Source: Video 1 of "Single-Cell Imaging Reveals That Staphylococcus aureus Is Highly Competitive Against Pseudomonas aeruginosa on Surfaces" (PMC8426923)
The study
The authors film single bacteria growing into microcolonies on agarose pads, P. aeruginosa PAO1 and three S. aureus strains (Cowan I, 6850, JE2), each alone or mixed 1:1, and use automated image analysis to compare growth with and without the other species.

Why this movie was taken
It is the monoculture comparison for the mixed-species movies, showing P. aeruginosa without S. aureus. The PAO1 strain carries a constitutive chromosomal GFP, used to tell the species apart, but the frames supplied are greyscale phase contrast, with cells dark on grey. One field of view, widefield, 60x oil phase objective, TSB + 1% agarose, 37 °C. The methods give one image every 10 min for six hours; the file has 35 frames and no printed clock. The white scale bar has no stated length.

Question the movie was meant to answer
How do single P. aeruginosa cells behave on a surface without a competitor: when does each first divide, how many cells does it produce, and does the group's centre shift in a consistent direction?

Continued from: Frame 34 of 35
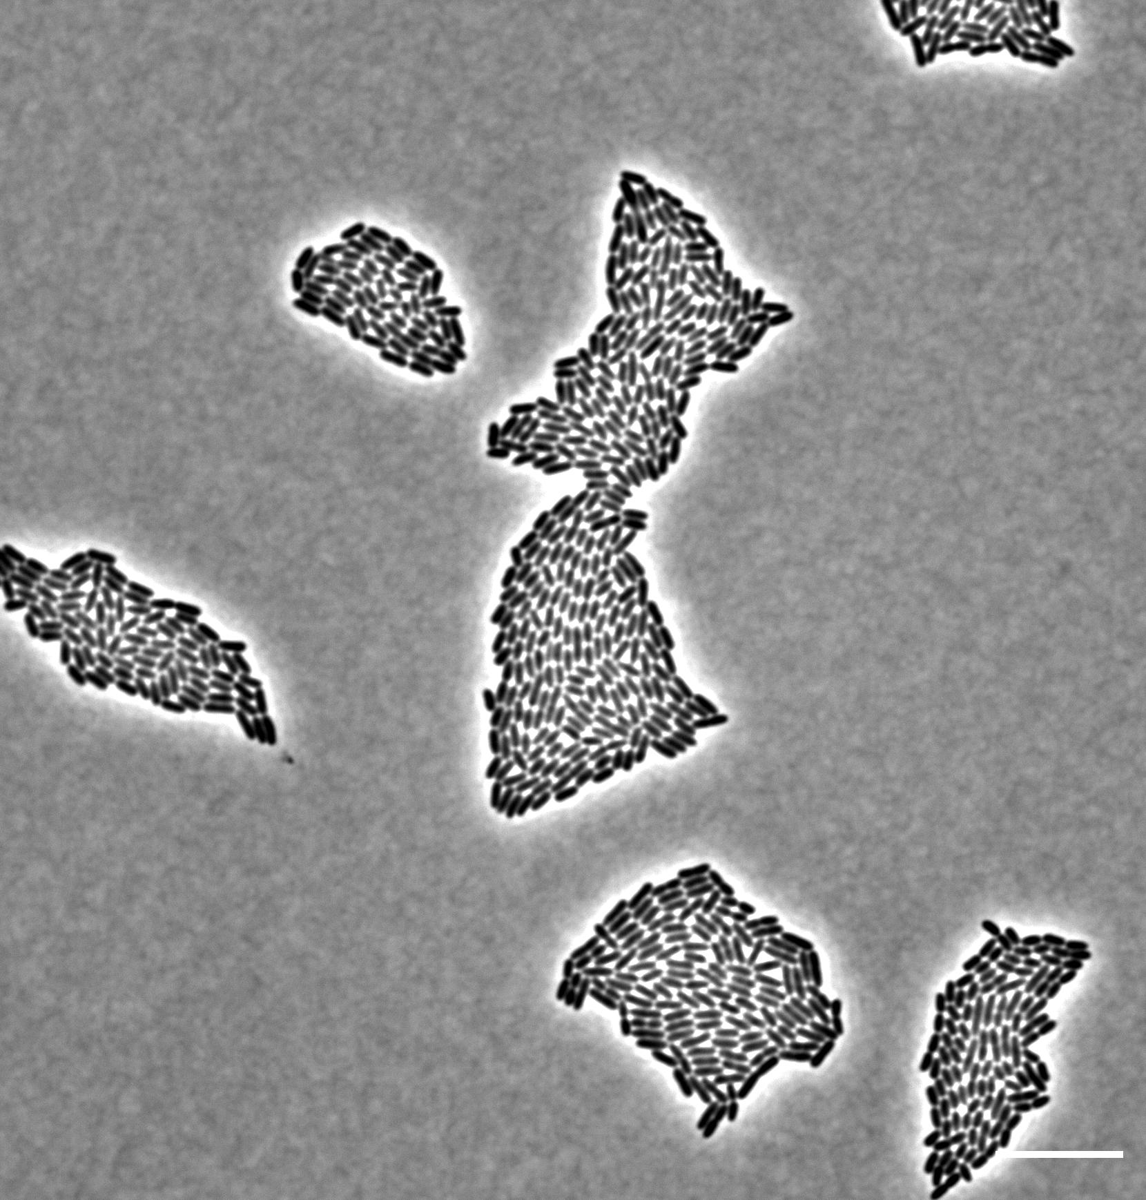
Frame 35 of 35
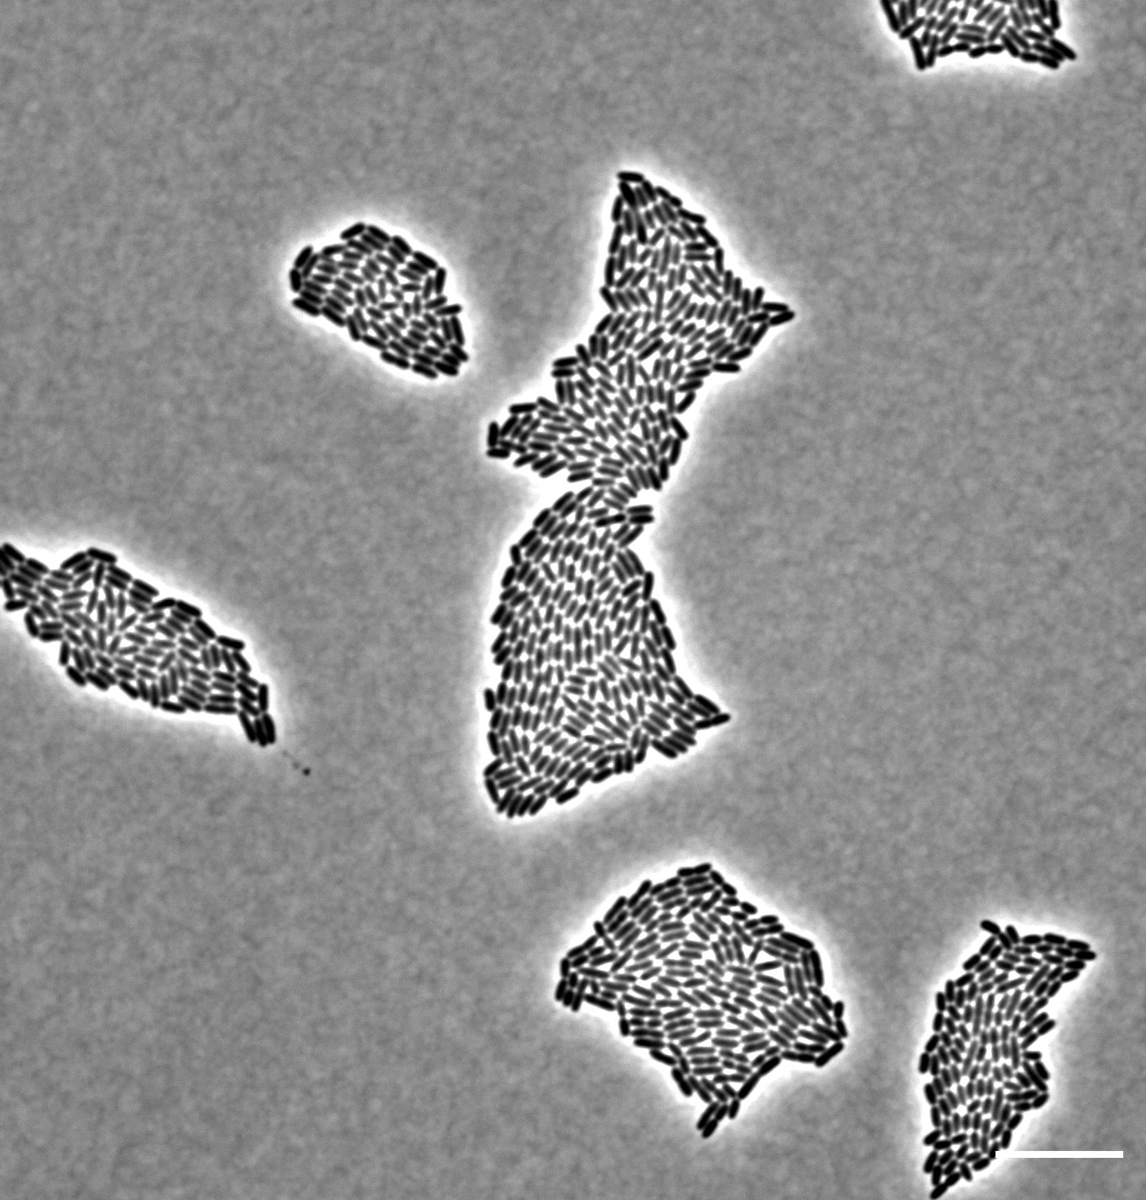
The clones are still growing, but only by a few per cent in this last 10 min. At the newest contact, cells from the central clone and the late clone's flank pack against each other, so the junction thickens and its left notch fills in slightly. The short pair on its right edge is nudged outward, as sideways pressure would do. The central clone's lower-left corner and the lower-right clone's upper tip also edge outward. Growth in the interiors is too slight to rearrange their files, and no cell leaves; the speck beyond the leftmost clone's tip is too small to be one.

As a baseline, first divisions spread over roughly 60–80 min, followed by area doublings in about 30 min at the peak, then a field-wide near-stop of unknown cause, a partial recovery and a second slackening. The isolated upper-left founder produced very roughly 70 cells, about six generations. Centres shifted in different, sometimes reversing directions, so uneven growth explains them without directed crawling, though brief pilus pulls could be missed.

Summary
Nine *P. aeruginosa* founders each built a flat clone by elongating, dividing and staying packed together. They started at different stages: two were constricted at 0 min, while the last completed its first division near 100 min. Visible cells then rose from about 26 at 100 min to a little over 60 at 150 min, and the area they covered doubled in about 33 min, quickening to about 30 min. The late clone stayed about a generation behind but grew just as fast, doubling every 30 min to roughly 16 cells by 210 min.

New pairs buckled and slid side by side, and larger groups folded at their ends and edges. Growth pressure is the probable driver, although pili were not tested. Growing edges met from about 170 min, and by 330 min four lineages had joined. Between 210 and 240 min expansion fell from about 25% to 2–3% per 10 min across the field while division continued, leaving shorter cells. It recovered to 6–7% by about 280–300 min, then slackened to 2–3%. By 340 min the field held several hundred cells, still apparently in one layer.

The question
Largely answered for this field. First septal breaks run from frames 3–5 (the two founders already constricted) to frame 11, a spread of 60–80 min at 10 min resolution if timing is even. Output is clearest for the isolated upper-left founder: about 8 cells in frame 16, about 35 in frame 25 and very roughly 70 in frame 35. Mergers (frames 18, 22 and 33) and clones cut by the field edge obscure several other totals.

Centres do shift, but in different and sometimes reversing directions (frames 16, 21, 29 and 35), and no cell visibly leaves its clone. This argues against sustained directed crawling, though brief movements could be missed. Later work on *P. aeruginosa* microcolonies with six other pathogens also found little evidence of active directional growth [PMC11445780]. One monoculture field cannot show what *S. aureus* changes.

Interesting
1. Small and large clones, touching or isolated, nearly stopped together after frame 22 and partly recovered together by frame 29. In the study's three mixed movies, *P. aeruginosa* stalls at about frames 20–23 too, even in small isolated clones, while in the JE2 movie the *S. aureus*-rich groups keep spreading at 4–10% per frame. That makes uneven frame timing an unlikely explanation and suggests a limit shared across each field and felt more by *P. aeruginosa*, such as oxygen. I am confident of the stall, recovery and shortening, not the cause. Tracking single cells on oxygen-controlled pads, with and without nitrate as an alternative electron acceptor, would test it.

2. Clones took different shapes: the leftmost stayed elongated, while the lower-middle splayed early and became broad. Early buckling may set later alignment; in *E. coli* and *P. aeruginosa*, uneven adhesion at the poles creates tension that drives daughter rearrangement and shapes microcolonies [PMC5856753]. Moderately sure of the shapes, unsure of the link. Tracking many clones, including a *pilA* mutant and pads of different stiffness, would separate pili from growth mechanics.

3. Clones apparently stayed one layer thick despite crowding, with misaligned patches and small bright gaps inside some (frames 29 and 35). Pad confinement may hold cells flat while misaligned sites mark local stress. Low confidence, because phase contrast could hide tilted cells. Confocal imaging of the GFP while varying pad stiffness would test this.

